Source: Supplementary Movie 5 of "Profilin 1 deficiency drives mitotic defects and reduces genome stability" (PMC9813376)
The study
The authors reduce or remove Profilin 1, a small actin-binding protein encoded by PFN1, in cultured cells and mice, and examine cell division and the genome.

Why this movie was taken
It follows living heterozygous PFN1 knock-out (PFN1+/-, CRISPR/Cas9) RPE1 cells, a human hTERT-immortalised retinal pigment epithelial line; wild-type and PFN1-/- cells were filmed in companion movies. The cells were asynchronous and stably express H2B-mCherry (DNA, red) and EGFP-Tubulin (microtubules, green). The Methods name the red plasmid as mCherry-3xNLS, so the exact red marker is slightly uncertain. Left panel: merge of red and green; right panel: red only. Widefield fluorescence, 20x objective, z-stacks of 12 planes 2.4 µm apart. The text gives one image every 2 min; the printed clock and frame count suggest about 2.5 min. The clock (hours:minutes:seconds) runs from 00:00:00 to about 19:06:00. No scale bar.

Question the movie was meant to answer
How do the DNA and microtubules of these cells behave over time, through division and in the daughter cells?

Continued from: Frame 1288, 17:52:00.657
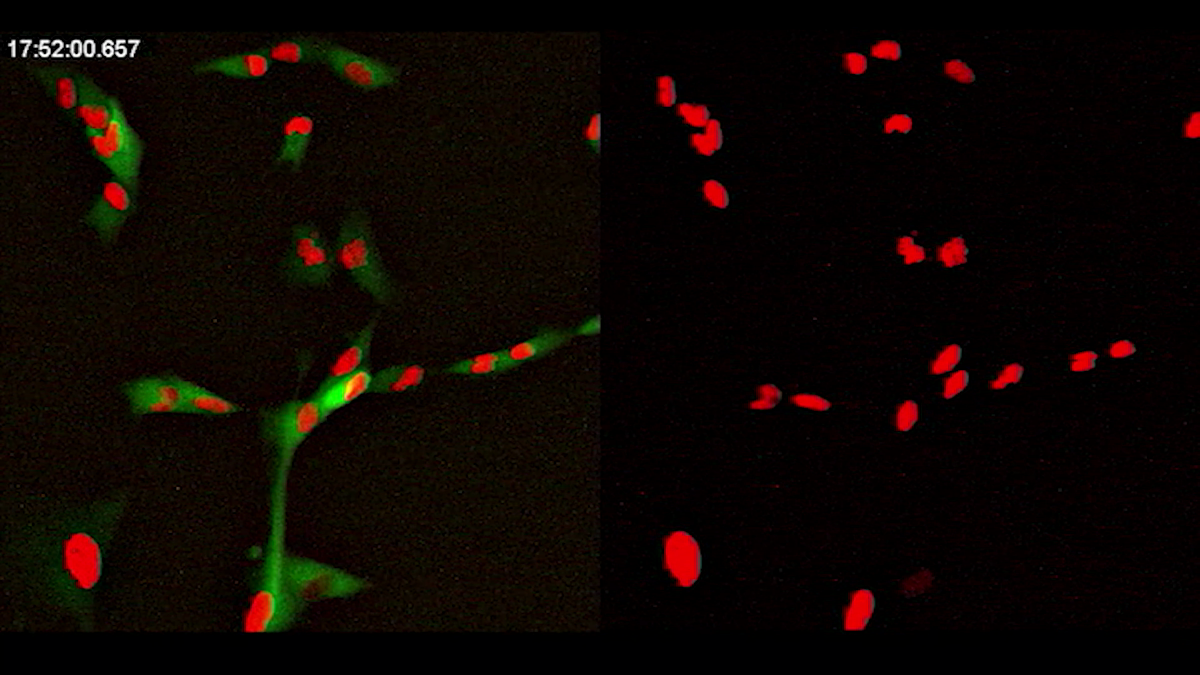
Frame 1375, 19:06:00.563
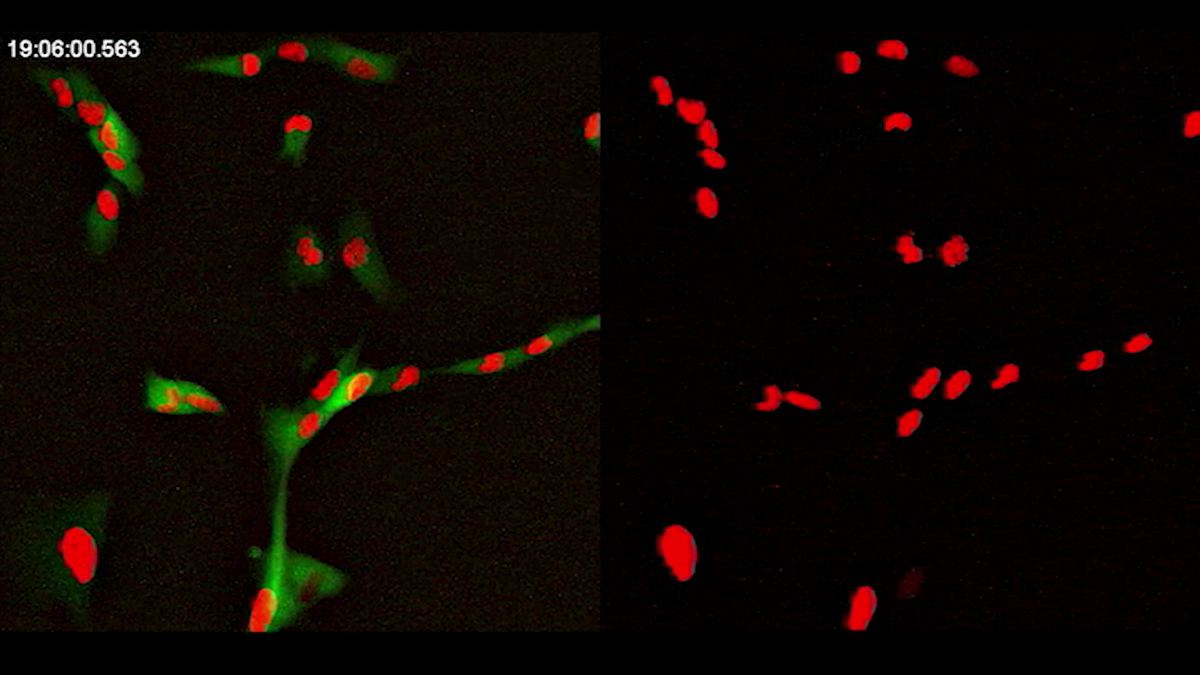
The faulty division's daughters end the movie in interphase, still with knobbly nuclei more than five hours after their chromatin parted. The gap between the nuclei widens by about a third, yet a faint, beaded H2B-mCherry strand still crosses it, so the chromatin bridge is probably stretching rather than gone, although a fine break would escape this resolution. The small DNA body also persists close to the same daughter, though it is hard to separate from that nucleus at the end; a micronucleus remains probable.

Elsewhere, the notched clump in the upper-left group gradually opens into two nuclei lying end to end, again showing overlap. In the isolated pair beside the chain, the tubulin-filled cytoplasm contracts and brightens while one nucleus becomes more deeply C-shaped and nears its neighbour. Without condensed chromatin, this is probably retraction and nuclear deformation, not mitotic rounding.

The giant nucleus never divides. Over 19 hours, four cells enter mitosis: three segregate their chromatin without a resolved error, though two of those aligned chromosomes late, and the fourth ends in a bridge and a probable micronucleus. Attributing this to reduced Profilin requires the companion movies.

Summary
RPE1 cells with one PFN1 copy use actomyosin to crawl, round up and furrow, while a microtubule spindle separates their chromosomes. The movie opens with one pair of daughters still joined by a thin tubulin strand that disappears by about 00:27; every other cell is in interphase until about 05:00. Cells migrate, retract tails and squeeze past one another, and crowded nuclei touch and part without fusing. Four cells then divide. The first condenses near 05:12, begins anaphase at 05:52 and furrows by 06:02. The second, round by 06:50, has a misaligned speck of DNA at 07:05, forms a plate by 07:10 and separates by 07:35, leaving a tubulin strand that is probably the midbody. The third, round by 08:50, keeps a chromosome fragment off its plate until about 09:35 and separates by 10:05. The fourth condenses near 09:20 but stays in mitosis with spiky, unaligned DNA for about 4.2 hours, probably held by the spindle checkpoint. From 13:35 its chromatin parts into two main masses and a fragment, with a thin chromatin bridge between the masses. Both daughter nuclei remain lobed to 19:06, and a faint strand still lies between them. The marker stays on condensed chromosomes, as H2B should.

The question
The movie answers this well for individual cells. They can round up, segregate DNA and furrow: the daughters at 07:50, joined by a thin tubulin strand, are the best example. But three of the four mitoses are abnormal: late alignment at 07:05, late alignment with delayed anaphase at 09:08 to 10:02, and a very long mitosis (12:04) ending in an anaphase bridge and a probable micronucleus (13:44 to 19:06). Condensation to anaphase takes about 40, 55, 75 and 250 minutes here. Three divisions followed in the wild-type companion movie took about 20 to 30 minutes with no chromosome visibly left off the plate. This fits a Profilin effect on chromosome alignment, but with so few cells it cannot prove one. A 20x widefield view could also miss single chromosomes, fine bridges and abscission.

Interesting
1. The cell that failed is the one whose nucleus was already lobed, and larger than most, at 00:00. An earlier error may have left extra chromosomes or centrosomes that stalled its next spindle. Profilin 1 itself sits at centrosomes and restrains microtubule nucleation there in mouse melanoma cells (PMC7668531), so a direct spindle defect is another possibility. Confidence is high for the identity and low for the cause. Centrin and kinetochore labelling, with tracking over two generations, would test it.

2. The chromatin bridge outlasts its mitosis by more than five hours. In other RPE1 work, bridges have a median life of about 10 hours and need actomyosin force to break (PMC7347108), so reduced Profilin might prolong them; these daughters also hardly move apart. The bridge is clear at first but close to the detection limit late on. Counting bridge lifetimes across genotypes with a sensitive bridge marker would test this.

3. The giant nucleus never enters mitosis in 19 hours. It may belong to a polyploid, p53-arrested cell, but the wild-type movie also contains a nucleus about three times the usual area, so it need not reflect PFN1 loss. Separately, some nuclei become lastingly notched; the one near the upper edge is a daughter of the third, late-aligning division, while the C-shaped one in the isolated pair did not divide on film. DNA content, p21 and lamin staining would separate missegregation from mechanical squeezing.

